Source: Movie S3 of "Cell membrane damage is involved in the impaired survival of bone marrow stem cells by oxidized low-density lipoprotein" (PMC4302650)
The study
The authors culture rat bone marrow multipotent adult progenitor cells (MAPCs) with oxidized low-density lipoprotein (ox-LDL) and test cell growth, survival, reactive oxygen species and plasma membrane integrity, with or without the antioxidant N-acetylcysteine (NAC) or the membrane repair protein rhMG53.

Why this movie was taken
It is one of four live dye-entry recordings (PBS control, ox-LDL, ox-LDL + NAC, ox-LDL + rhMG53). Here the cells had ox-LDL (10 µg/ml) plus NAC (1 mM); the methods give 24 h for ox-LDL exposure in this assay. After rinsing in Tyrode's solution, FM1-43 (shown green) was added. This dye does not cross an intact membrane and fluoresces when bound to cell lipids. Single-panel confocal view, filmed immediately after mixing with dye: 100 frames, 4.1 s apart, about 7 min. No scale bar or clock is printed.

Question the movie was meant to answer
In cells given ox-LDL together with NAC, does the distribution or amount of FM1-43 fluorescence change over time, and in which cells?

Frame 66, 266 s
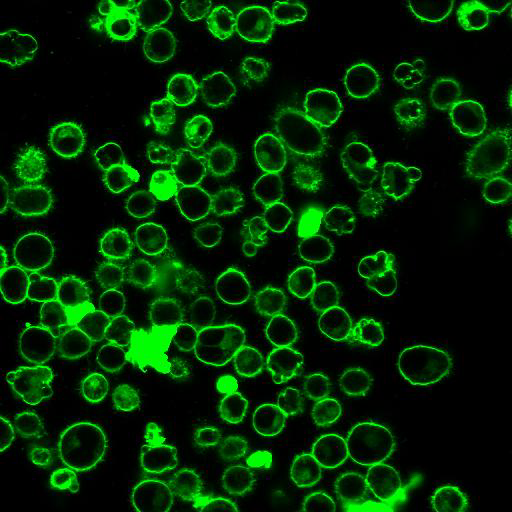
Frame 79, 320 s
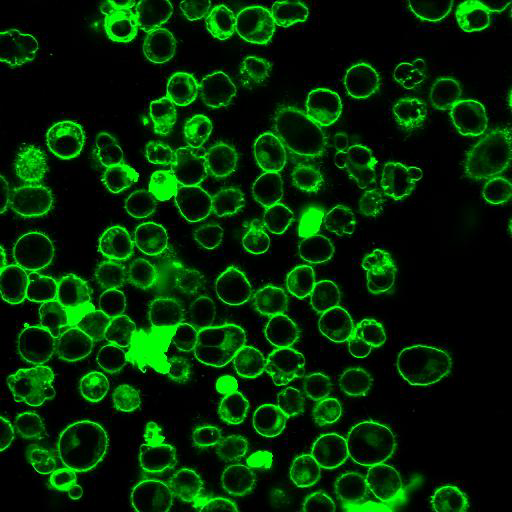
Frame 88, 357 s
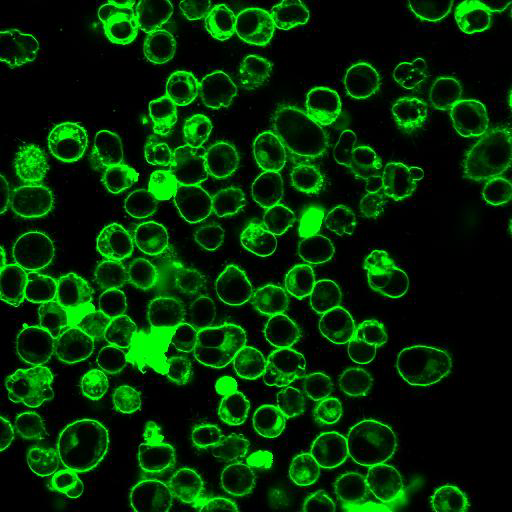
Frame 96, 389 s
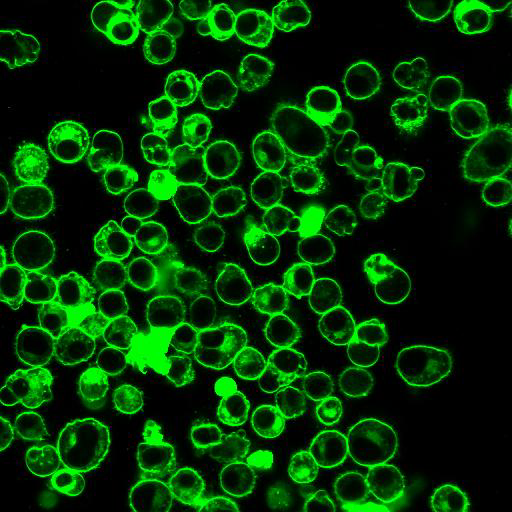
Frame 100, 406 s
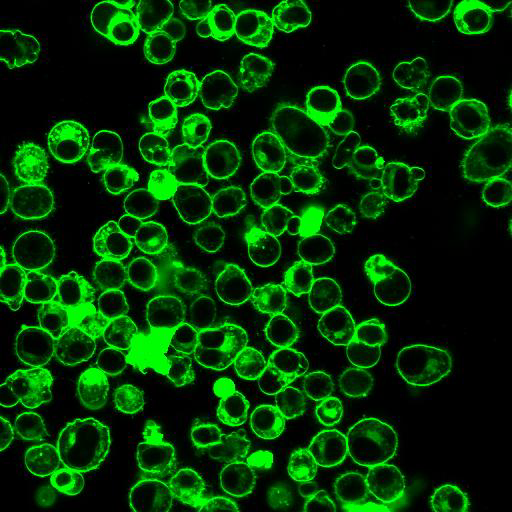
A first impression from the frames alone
A late wave of large, thin-rimmed, dark lobes spreads to many MAPCs, including smooth ones, as internal staining accelerates. Seen: before about 330 s, blebs are mostly small and confined to irregular cells; by 406 s broad dark lobes sit on many cells while stained area rises fast. Established: calcium entry can weaken the cortex and activate lipid scramblases, and scramblase activation in other cells can expand the surface and produce large blebs. Inference: a shared late stress (calcium or water entry, dye, light, rinsing, or late ox-LDL injury) crosses a threshold in many cells within about a minute. The near-synchrony is not explained by a lesion fixed 24 h earlier. Part of the wave could be lobes entering the section as outlines widen again.

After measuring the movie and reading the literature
Late ballooning of stem cells injured by ox-LDL
Late in the film, several dye-filling bone marrow stem cells treated with ox-LDL and NAC push out large, clear, round membrane balloons; the single ox-LDL film shows fewer of them, and the single buffer and MG53 films show only a few small blebs.

Cause is untested. The movie has no calcium, scramblase or osmotic readout, no z-stack and no replicate. What can be judged is whether the lobes exist, when they appear and in which movies.

They exist. Of 17 hand-picked lobes in the NAC movie, 7 enlarge in focus, which refocusing cannot produce; 3 begin as haze and become rings, so they partly enter the section; 4 are ambiguous; 3 sit on cells already blebbed before frame 60. Eleven of 17 first appear clearly at frame 80 or later, but only 8 of 17 without a noted earlier bleb. The selection favours lobes visible at the end. Footprint and rim sharpness dip and recover, which adds to the apparent synchrony. "A wave within about a minute" is too strong.

The lobes recur, fewer, in the ox-LDL movie, including a clear balloon on a smooth cell from about frame 76. The PBS and MG53 movies show a few small blebs. Newly covered background in frames 70-100 was 12161 and 3308 px against 258 and 511 px, a rough measure that includes closed gaps and movement. With one movie each, this is a pattern, not a treatment effect.

The link with staining is mixed. Hosts were brighter before the lobes, and 11 of 14 with a scorable onset filled first. Staining accelerated late in hosts (median gain 6.1, then 17.8) but not in other cells (4.1, then 3.9). Against this, filling onset did not predict lobe onset (p 0.22), one host filled after its lobe, two never reached threshold, hosts were already brighter at frame 1, and late-lobe hosts alone were not significantly brighter at frame 76 (p 0.07). PBS interior signal also rose, more than MG53, with few blebs.

I take these as injury blebs on leaking cells: membrane leaves the cortex and fluid inflates it. That is inference, at about 75%. Calcium-driven membrane expansion is known in Jurkat cells and neither supported nor excluded here. Light, dye or rinse alone is unlikely given the PBS movie, but may trigger injured cells.

The paper plots the accelerating dye signal in Fig. 4C, with ox-LDL and NAC curves overlapping. Its text does not mention blebs. Blebbing with FM1-43 entry is already described in injured endothelial cells. What remains new is a small case: late ballooning in ox-LDL-treated MAPCs, present with NAC. A blind count in every cell, replicate movies, z-stacks and calcium-free or osmotically supported medium would decide the rest.

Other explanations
1. Refocusing or entry into the section. For: footprint and sharpness recover together; 3 of 17 lobes start as haze and 4 are ambiguous. Against: 7 of 17 enlarge in focus. As sole cause about 8%; as contributor to number and synchrony, very likely.

2. Field-wide stress (dye, light, rinse) alone. For: late window in both ox-LDL movies. Against: the PBS movie, for which the methods give the same handling, has few small blebs; but it is one movie and laser settings are not stated. Alone about 7%; as a trigger of primed cells, open (about 30%).

3. Calcium-driven TMEM16F membrane expansion. For: shown in Jurkat cells with FM4-64. Against: no calcium, phosphatidylserine or membrane-area measurement here. As driver about 15-20%, untested.

4. Apoptotic blebbing. Against: large lobes, none seen retracting in the strips, dye entry. About 7%; no caspase or annexin data.

5. Cell movement or closed gaps. Explains part of the automated area, not attached growing lobes.

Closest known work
Nearest: PMC12338662 (opened in passages). FM1-43 imaging of endothelial cells shows blebbing with dye filling around an unstained nucleus after histones or ionomycin. Same: dye, blebs with permeabilisation, only some cells respond. Differs: cell type, acutely added agent, 40-60 min, and low calcium worsened the histone response.

PMC6933383 (opened in passages): same group, MAPCs, ox-LDL, NAC, MG53, FM1-43. Same dye-entry result. My search terms included bleb and swell and returned only dye-entry passages; its figures and movies were not viewed.

PMC6345885 (opened in passages): calcium ionophore and TMEM16F expand Jurkat surface membrane, then protrusions and shedding. Differs: direct ionophore; expansion measured by capacitance.

PMC8371123 (text search only, no match).

Seen as search abstracts only: PMC8293990, PMC10657445, PMC3758302, PMC6586354.

What is left as new: only that ox-LDL-treated MAPCs balloon late in an FM1-43 recording, with NAC present, and that this was seen in 2 ox-LDL movies and hardly in 1 PBS and 1 MG53 movie.

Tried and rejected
Pure refocusing: rejected as sole cause because 7 of 17 lobes enlarge in focus.
Splices or repeats: no near-duplicates.
Light, dye or rinse alone: unlikely, as the one PBS movie has few small blebs.
Lobe onset predicted by filling onset: not supported (p 0.22), but the late speed-up is concentrated in hosts, so a link is not excluded.
Automated onset histogram: not used as evidence of synchrony; its peak is shaped by start and end frames and closed gaps.
Fixed interior regions: not clean dye entry, since PBS also rises.
Not run (no calls left): blind lobe count in every cell of all four movies.

